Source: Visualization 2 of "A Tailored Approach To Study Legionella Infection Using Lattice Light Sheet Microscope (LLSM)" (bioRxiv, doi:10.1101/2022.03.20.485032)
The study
The authors build a lattice light sheet microscope and a workflow for live 3D imaging of RAW264.7 mouse macrophage-like cells, with or without Legionella pneumophila infection, embedded in collagen on a coverslip at 37 °C with CO2 control.

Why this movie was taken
It is a check of the imaging routine, on one sample kept on the microscope for up to 22.5 h. Three regions (Cell 1, Cell 2, Cell 3) were each imaged non-stop for 50 time points, about 30 s per volume (about 26 min), then imaged again some 3 to 5 h later. Clips are joined and labelled in red, for example "Cell 1" or "Cell 3 (revisit)"; the exact clip order is not stated. The grey signal is probably cytosolic mCherry in the macrophages, shown as a projection. The cells are probably uninfected, but this is not stated. The elapsed clock appears to restart with each clip; date and time are printed below it. Scale bar 8 µm.

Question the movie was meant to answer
What are the shape and activity of the cells during the continuous imaging, and what are they at the later visit?

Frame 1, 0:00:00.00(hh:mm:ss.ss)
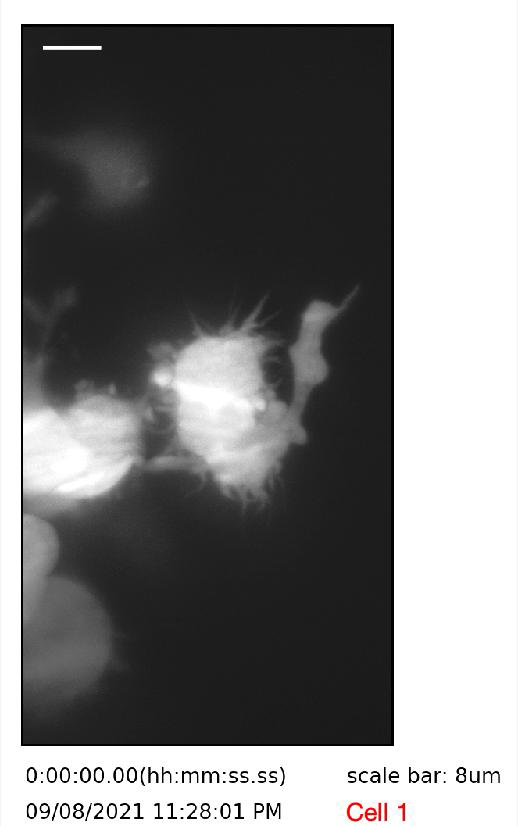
These are RAW264.7 macrophage-like cells in collagen, probably uninfected. A macrophage samples its surroundings by continually remodelling cortical actin: bundled filaments push out thin filopodia, branched networks raise ruffles and lamellipodia, and myosin contraction pulls them back. The signal is probably cytosolic mCherry, so it reports cell volume and thickness rather than actin itself, and thin protrusions look dim because they hold little cytoplasm. The experiment asks whether this surface activity continues through about 26 min of non-stop volume imaging, and whether the same cells still look healthy hours later; light-stressed cells would be expected to round up, bleb or stop moving.

At the start, the central macrophage looks intact and well extended. Its body, roughly 16 by 23 µm, carries straight filopodia several micrometres long on one side and a fringe of shorter, curved projections on the opposite side. A long, knobbly process with a tapered tip rises beside it, probably its own arm, though it could belong to another cell. A thin bridge reaches the rounder neighbour, either a contact or simply overlap in projection. Small round knobs on the flank may be ruffle tips or blebs. The bright band across the body is probably thicker or folded cytoplasm. One frame cannot show which protrusions are growing.

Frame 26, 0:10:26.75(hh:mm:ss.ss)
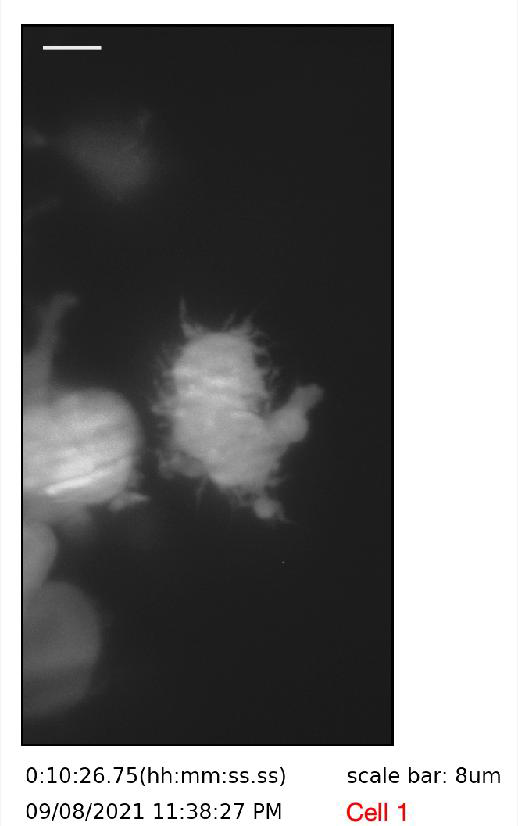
The macrophage keeps remodelling its surface, and its large arm both retracts and starts to rebuild within 10 min. The knobbly arm shortens from roughly 20 µm to a thin stub of about 8–9 µm by 5 min, its tip drawing back about 10 µm between 0.5 and 3.7 min. It shortens toward its base on this cell, which supports its being the cell's own. Loss of tip adhesion to collagen followed by myosin-driven contraction probably explains this phase. From 6.3 min the stub splits into two blunt lobes, and the upper one swells into a broad paddle by 9 min before the arm narrows to a lobed stub at 10.4 min. Branched-actin growth has probably restarted at the same site.

The bridge to the neighbour persists past 7 min, then breaks up by 8 min and leaves a gap, so any contact was temporary. Filopodia change length and direction throughout, and a small knobbed projection formed at the lower end by 3.7 min is still there at 10.4 min. The early flank knobs vanish by about 1 min, fitting transient ruffles or blebs.

The dimming, against a steady background, is probably mCherry bleaching, not cytoplasm loss, because the body keeps its size. Continued protrusion without widespread blebbing argues against severe light damage so far.

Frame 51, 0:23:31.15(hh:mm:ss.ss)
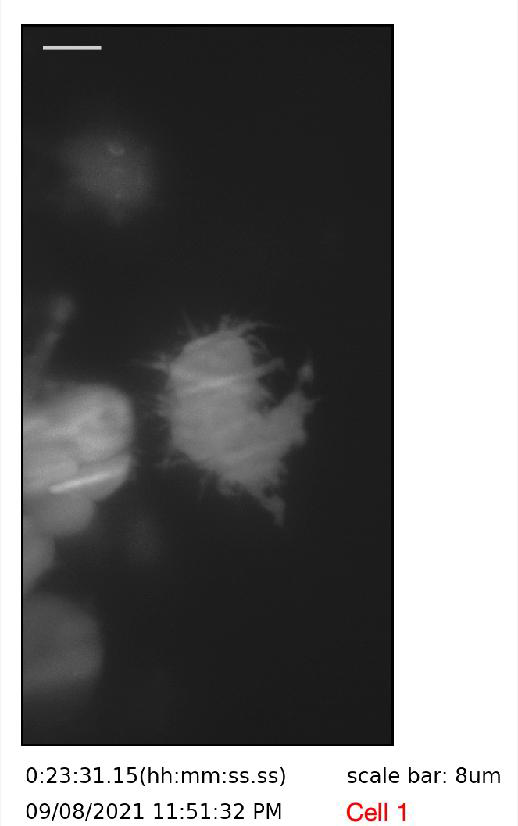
The macrophage keeps probing without moving off, repeatedly rebuilding its large arm at the same site. The arm draws down to a short stub by 12.5 min, regrows to roughly 10 µm by 17–18 min, shortens by 19 min, spreads into a broad, forked tip by 22 min, then narrows to a tapered spike. Local Rac- and Arp2/3-driven actin growth probably alternates with myosin contraction there, without adhesion firm enough to pull the body along.

A broad lobe rises at the upper end from about 18 min and is gone by 20 min, as expected of a transient ruffle. A thin filopodium spans the gap to the neighbour at about 19 and 21.5 min, each time touching or overlapping it for no more than about a minute, and the neighbour raises a short forked projection there around 19–20 min. The lower knob shrinks away by 17 min, and a pointed projection replaces it.

The bright bands in the two cells mostly tilt in opposite directions, which fits folded or thicker cytoplasm better than striping from one light sheet. Despite further dimming, probably bleaching, the cell neither rounds up nor blebs widely, so its protrusive machinery still works.

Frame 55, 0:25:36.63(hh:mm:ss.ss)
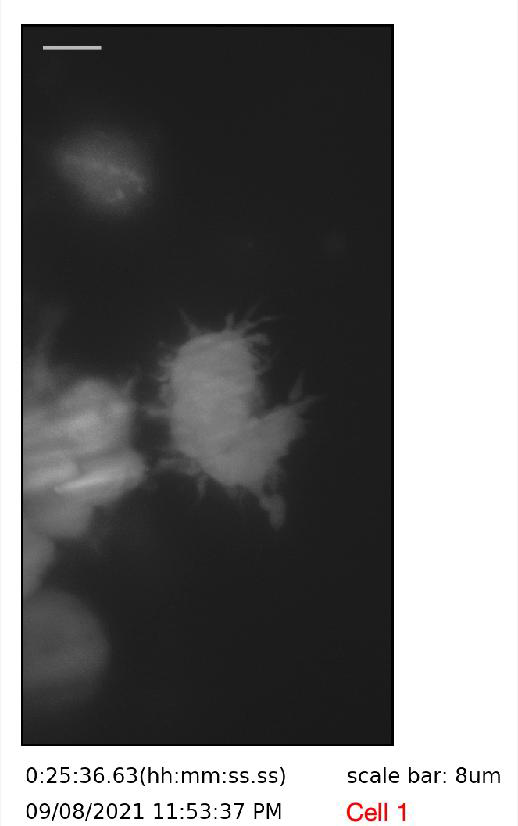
The neighbouring macrophage reaches toward the central cell again, so the remodelling is not peculiar to one cell; it had already raised short projections on this edge several times during the run. Its flank, smooth for the preceding 2 min or so, frays by 24 min, then extends a tapered protrusion about 3–4 µm into the gap. From 24.5 to 25 min this meets or overlaps a thin filopodium from the central macrophage; by 25.6 min it is blunter and about 1–2 µm shorter, with a narrow gap. Local branched actin growth followed by contraction probably drove this. Contact could have triggered the slight withdrawal, though chance overlap in projection fits too.

The central macrophage's arm tip briefly holds a teardrop swelling, probably cytoplasm in a narrow process, then thins to a short spike. Its lower projection changes from pointed to knob-ended, and straight filopodia splay from its upper end. The band across this cell fades while the neighbour's persists, as expected if each band is a local fold or thickening.

This is about the fiftieth volume: both cells end the continuous run still protruding, without rounding or widespread blebbing.

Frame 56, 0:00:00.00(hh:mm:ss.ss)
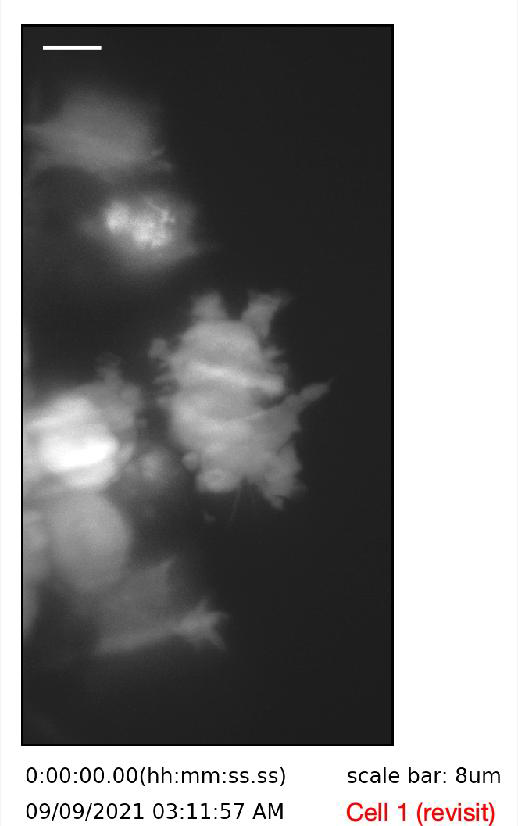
About 3.3 h later by the printed clock, the macrophage, presumably the same cell, remains near its old position and extended, so the continuous imaging did not kill it or make it round up. Its projected outline is about 15–20% larger than at the end of the run, partly because its upper end now carries broad, blunt lobes about 4 µm long where thin filopodia splayed before. This suggests a shift toward branched-actin ruffles. A tapered arm still leaves the same flank. The rounded knobs at the lower end could be ruffle tips or small blebs.

The cell is about a fifth brighter relative to the background than at the end of the run, but well below its first volume, so recovery is only partial; new mCherry or a thicker cell could explain it. The bright band has returned and runs into a flank lobe, which favours a cytoplasmic fold.

The surrounding cells have rearranged: a spread cell with a forked tip lies below. Above, one cell contains bright clumps, perhaps mCherry or autofluorescent material in lysosomes, or a sign of a dying cell.

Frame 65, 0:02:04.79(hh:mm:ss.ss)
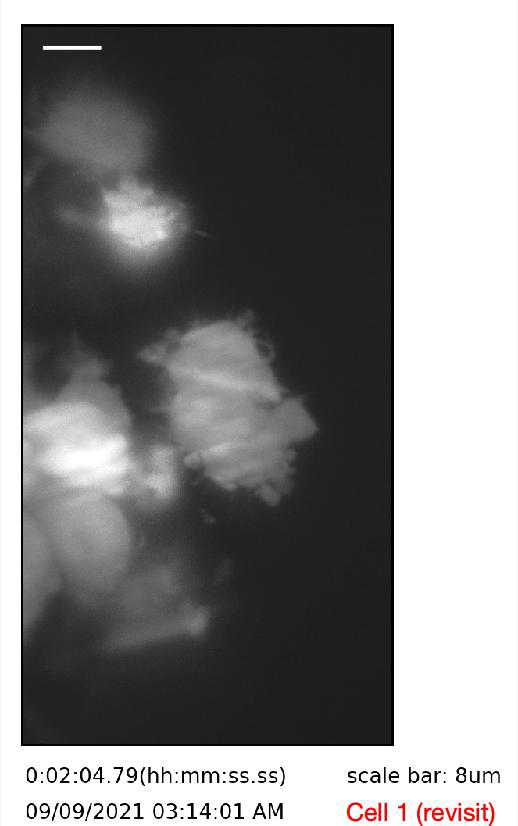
The macrophage turns over its surface at least as vigorously as it did hours earlier, replacing most large protrusions within 2 min; its edge shifts about 0.4–0.55 µm per 30 s volume, against about 0.3 µm during the run. Its two blunt upper lobes persist at 0.5 min. By 1 min one has sunk to a low fringe while the other has narrowed into an arm about 5 µm long, and by 2 min both are gone, leaving a short fringe and curled filopodia. This fits loss of branched-actin growth followed by rapid contraction. Meanwhile the flank arm forks, becomes a spike again, then broadens into a blunt lobe, and a pointed projection facing the neighbour thickens. The lower lobe also shrinks, but a small rounded knob persists, so it is not a quickly retracting bleb.

The cell with bright clumps develops a ragged edge and a thin filopodium by 2 min, making death less likely. Its signal looks more continuous, perhaps because it shifted in depth. The spread cell below withdraws its forked tip to a blunt end, so remodelling remains widespread.

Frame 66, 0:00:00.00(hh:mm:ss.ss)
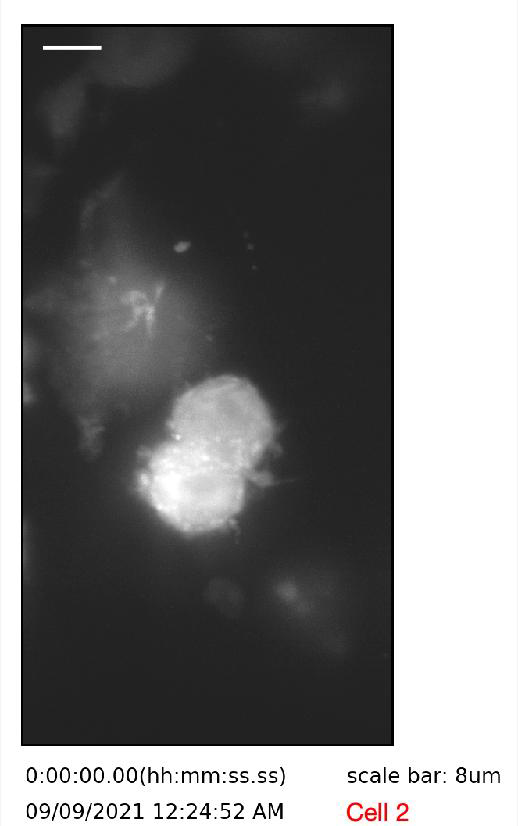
This is a different group of macrophages, at an earlier printed time than the Cell 1 revisit, so the changed shapes are not a response of the cell followed so far. Here two rounded bodies, each about 14 µm across, press together at a waist. Each holds a dimmer oval, probably its nucleus, which favours two cells over one lobed cell. They could be daughters of a recent division or two macrophages in contact; one frame cannot decide.

Both carry much shorter protrusions than Cell 1: small ruffles or filopodia along the edges, plus a knob at the waist with a thin filopodium, about 7 µm together. Bright specks concentrate near the junction, perhaps small surface folds or vesicles. A larger, dimmer cell beside them has branched bright ridges, probably ruffles.

Since this is the region's first volume, its roundness is the starting state, not damage from its own continuous imaging, and later rounding must be judged against it.

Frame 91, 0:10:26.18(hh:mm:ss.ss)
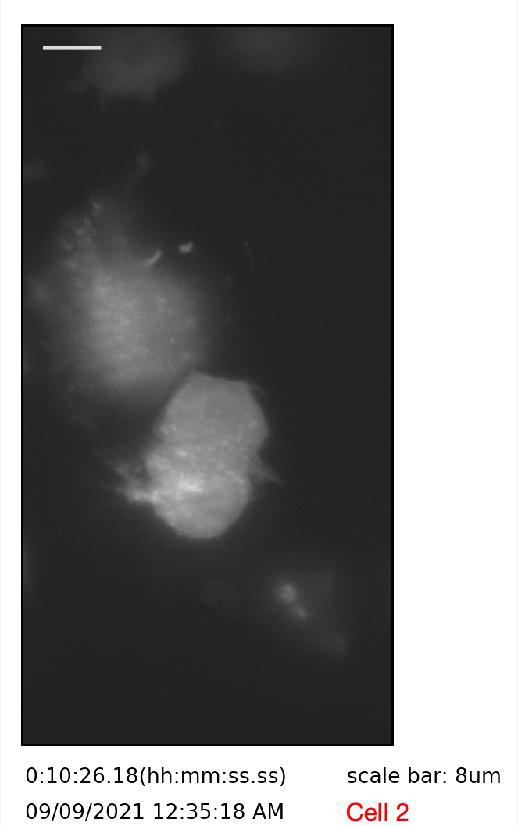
The paired macrophages stay joined while their surface activity moves from a general fringe to a few local sites. Ruffles flare along the outer flanks of both by 1.5 min, then subside between 4 and 6 min, leaving smoother edges. By 10.4 min the lower cell has a frayed projection about 5 µm long with a bright base, probably where branched-actin growth is now concentrated.

The notch between them persists to 8.3 min, then becomes shallower as the pair turns into a more oval outline. Tighter adhesion or rotation in depth could explain this. They neither separate nor spread apart, so the movie still cannot tell recent daughters from adhering neighbours.

The dim cell is also active. Its curved outer margin sends a thin strand to the lower cell's flank at 1–1.5 min, and a longer one, about 16 µm, meets or overlaps it at about 6 min and fades by 7 min; this looks like a ruffling edge of a thin, mostly out-of-plane margin. Its first bright ridges vanish by about 1 min, but new ones form from about 5 min, as expected of transient ruffles. Small spiky bodies nearby come and go, probably protrusion tips crossing the imaged depth. Dimming again fits mCherry bleaching, without widespread blebbing.

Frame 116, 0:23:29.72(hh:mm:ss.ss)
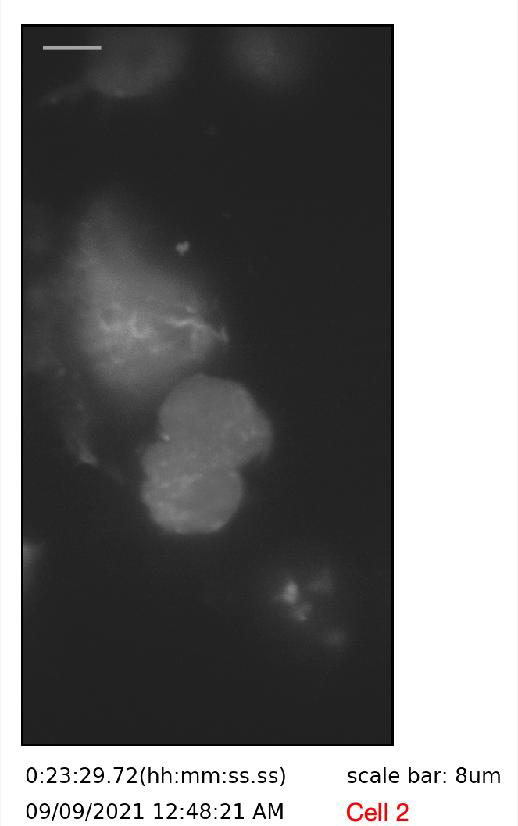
The paired macrophages become quieter and smoother while their waist deepens again. The lower cell's frayed projection draws in by 12.5 min, re-extends as a knob-ended arm about 5 µm long by 14.6 min, then shrinks and is lost by 21 min. The filopodium at the opposite side of the waist persists to about 16.7 min and is gone by 19 min. Actin-driven protrusion has probably slowed at both sites; outline change per volume has fallen by about a quarter since the start of the run.

By 23.5 min the upper cell bulges beside the sharper notch. The earlier shallow notch was therefore reversible, fitting rotation or a passing change in cell shape better than lasting adhesion. The junction is still about 12 µm wide, so there is no sign of final separation.

The dim cell builds changing bright ridges at its edge nearest the pair. Its outer margin again ruffles into a curved ridge that comes to within about 1 µm of the lower cell at 17–19 min, fades, and re-forms by 23 min. The region thus remains active. The pair shows no widespread blebbing, but its quieting could be natural variation or mild light stress; the revisit should help test this.

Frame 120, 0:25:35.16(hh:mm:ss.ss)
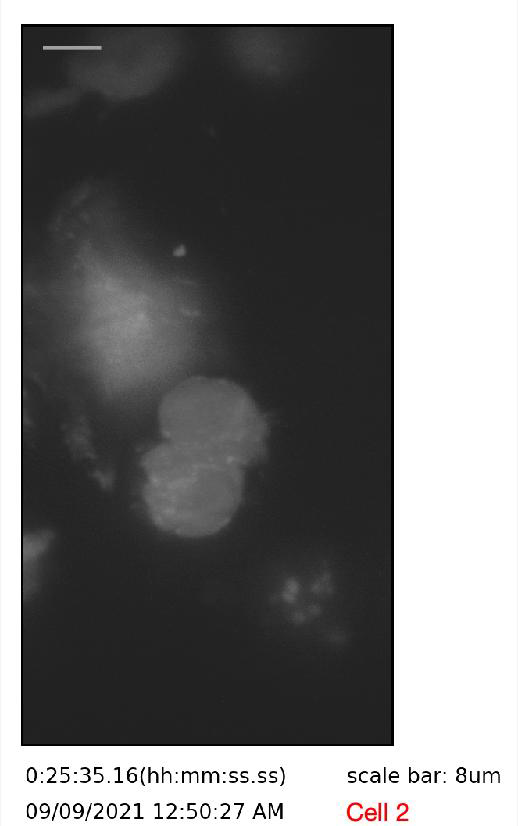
The paired macrophages end their continuous run still joined and rounded, but surface activity has not shut down. The waist and the upper cell's bulge barely change, while very short, hair-like filopodia reappear on that bulge from about 24.5 min and the lower cell's outer flank roughens by 25.6 min. Small actin bundles are probably still being assembled at the cortex without the larger branched networks needed for broad arms. This weakens lasting light stress as the explanation for the earlier quieting, without excluding it.

The dim cell remodels faster. Its bright edge ridge curls into a loop by 24 min and is gone 30 s later; a thin projection then appears at that edge and largely disappears by 25.6 min, as expected of a folding and collapsing ruffle. The process near the lower cell loses its thin tip, then reappears as a frayed, brighter patch by 25 min, by regrowth or by movement through the imaged depth.

At about the fiftieth volume, neither separation nor widespread blebbing is visible.

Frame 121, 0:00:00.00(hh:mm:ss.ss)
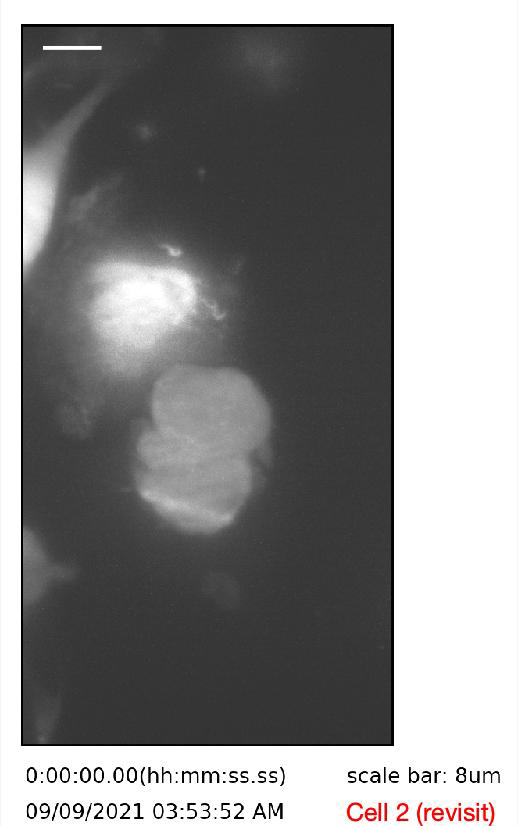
About 3 h later by the printed clock, the paired macrophages are still rounded and joined, with no clear sign of damage. They are slightly larger in outline, by about 6%, and neither has spread into the collagen. Such lasting attachment makes ordinary cytokinesis in progress less likely, though daughters that stayed adherent, or unrelated neighbours, still fit. An extra lobe now sits at the waist, with a crease across the lower cell, probably a cortical fold or rotation of the pair. The edges are mostly smooth, with only a fine filopodium on the lower cell, so quieting could be this pair's resting state.

The surroundings have changed more. The formerly dim cell outshines the pair and carries curled edge projections, probably ruffles or filopodia; it may have thickened or moved into the imaged depth. A spread cell with a long tapered process has entered, showing that motility continues.

The pair looks brighter on screen, but the background has risen in the same proportion, about 1.5-fold, as a rescaled display would give. Relative to background its signal is unchanged, so there is no evidence that this pair replaced its bleached mCherry.

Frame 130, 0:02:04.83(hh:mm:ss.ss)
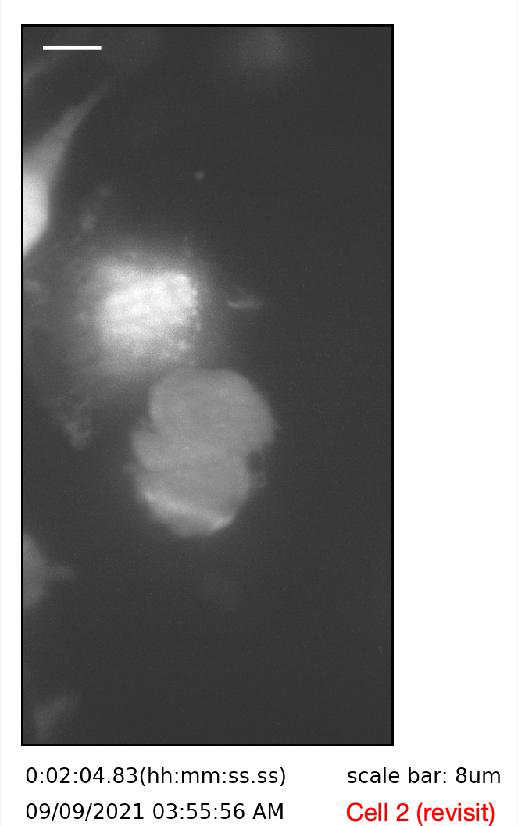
The bright macrophage beside the pair turns over its surface projections within about 30 s to a minute, much faster than the pair changes shape. Of its two curled projections, the upper one is lost by 0.5 min while the other folds into a small loop, which is gone by 1.5 min. A straight spike about 3 µm long then appears and almost disappears by 2 min, leaving beaded points along that edge. The curls are probably ruffle edges or buckled filopodia, and the spike a filopodium. A curved sliver now lies about 4 µm beyond the bright body, perhaps a ruffle on a thin margin too dim to see.

The pair stays joined but is not inert. The cleft beside the extra lobe deepens, short fringes appear along the lobe by 1.5 min, and a small curved projection forms at the opposite notch. Its outline shifts about 0.13 µm per 30 s, much as at the end of the continuous run, so the cortex still remodels locally and activity has neither recovered to its early level nor fallen further. The spread cell gradually draws its near end back about 3 µm, by contraction or migration.

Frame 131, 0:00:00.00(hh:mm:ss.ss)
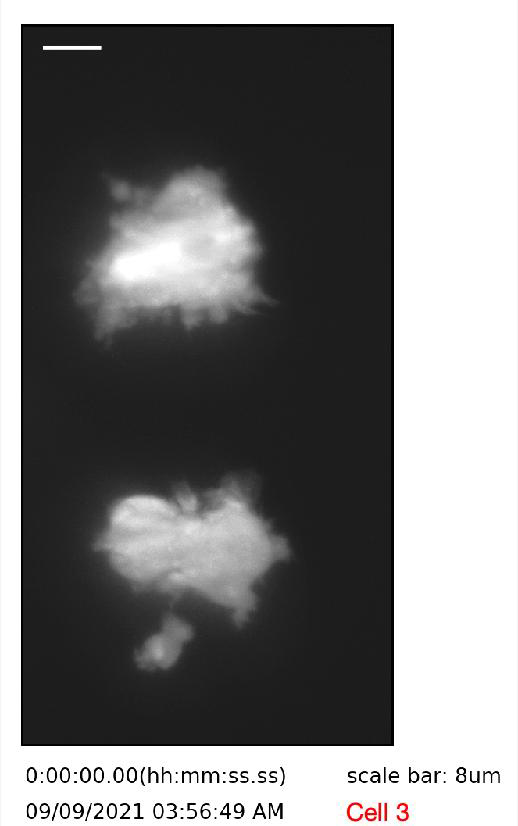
This is a third group of macrophages, first imaged about a minute after the Cell 2 revisit, so its starting state shows cells that had waited hours on the microscope without their own continuous run. Both main cells look intact and strongly protrusive, which suggests that holding at 37 °C in collagen had not shut down their actin machinery.

The upper macrophage, roughly 22 µm across its body, carries blunt, frayed lobes 2–4 µm long along its lower edge, probably ruffles, and tapered filopodium-like spikes at one corner. Its brightest band is probably thick cytoplasm, and a dimmer patch beside it could be the nucleus. The lower macrophage has a notched upper edge with folded, sheet-like projections, so it could be one lobed cell or two pressed together.

A knobbed body about 8 µm long lies just below, with a faint strand between them. It could be an arm of the lower cell, part of another cell, or a fragment; later frames should show whether it moves with the cell.

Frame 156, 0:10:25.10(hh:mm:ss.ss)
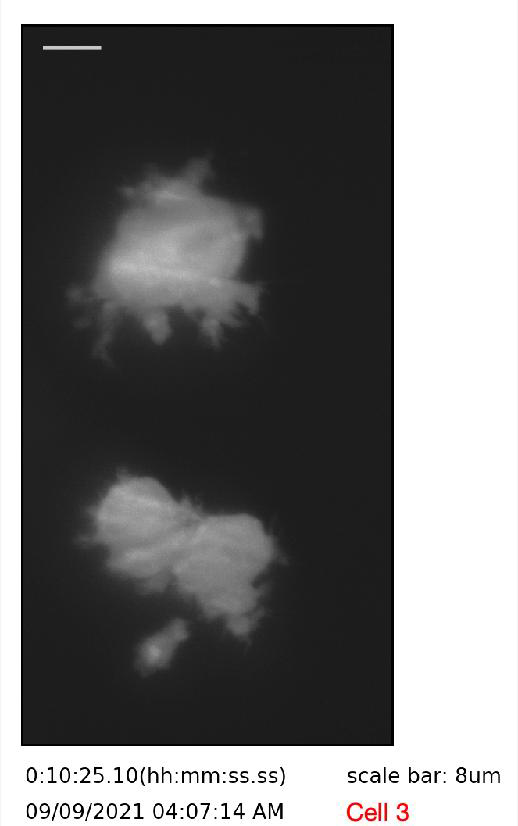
The upper macrophage stays in place but reorganises its lower edge from a continuous ruffled fringe into separate protrusions. Thin filopodia reach out from both lower corners by 3.6 min, one corner carries a broader, frayed process by 8.3 min, and by 10.4 min blunt lobes about 4 µm long stand apart along the edge. Branched actin growth has probably become concentrated at a few sites while the cortex between them contracts. The broad bright patch gives way to a narrow ridge, suggesting that thick cytoplasm has redistributed beside a fold.

The lower body now looks more like two adhering macrophages than one lobed cell. A cleft appears by 1.5 min, and the halves then shift relative to each other, tilting their common axis by about 20° by 8 min without parting. Ruffles in their upper notch collapse between 6.2 and 8.3 min.

The knobbed body loses its faint strand by 1.5 min, but its near end reaches toward the pair again at about 2 min and comes up to or overlaps its lower edge at 6–8 min. It does not follow the pair's shift, favouring another cell's process or a fragment over an arm. The cells dim against a steady background, as bleaching would give. Neither widespread blebbing nor general rounding appears.

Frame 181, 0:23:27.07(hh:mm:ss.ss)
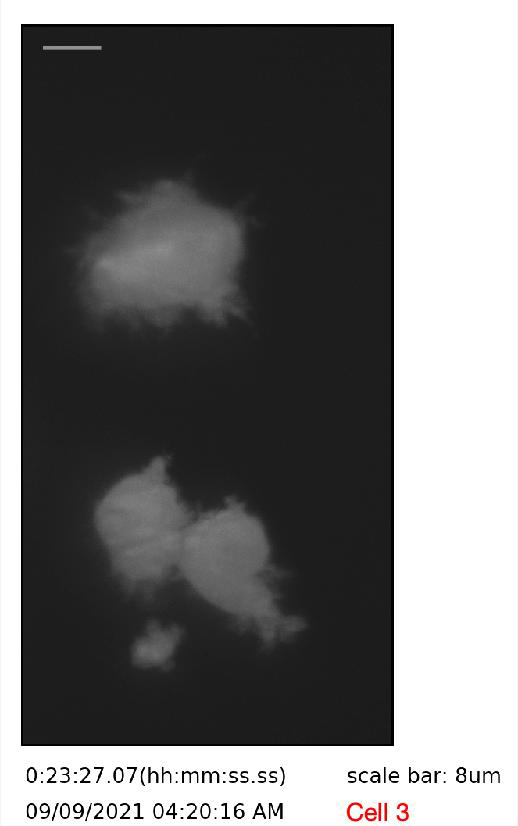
The right-hand macrophage of the lower pair polarises away from its partner. It is compact, about 14 µm across, at 12.5 min, then stretches from 14.6 min into a tapered body ending in a frayed process, about 22 µm overall by 23.5 min. Actin growth is probably being confined to that end, since a fringe on its other flank at 17 min is gone 2 min later. Its partner raises a lobe of about 5 µm at the notch, loses it by 17 min, and later extends a knobbed projection from its top. Their contact narrows sharply around 12.5 min, then partly widens again, so neither has migrated away.

The knobbed body extends an arm that touches or overlaps the pair at 19 min, then withdraws it to leave a gap of about 2–3 µm. That active cycle makes inert debris unlikely and fits another cell's protrusive tip, although a living fragment remains possible.

The upper macrophage's separate lobes merge into a low fringe, while filopodia splay from its upper flank at 17–21 min and then shorten. Its hazier edge may reflect focus drift, so protrusion loss there is uncertain.

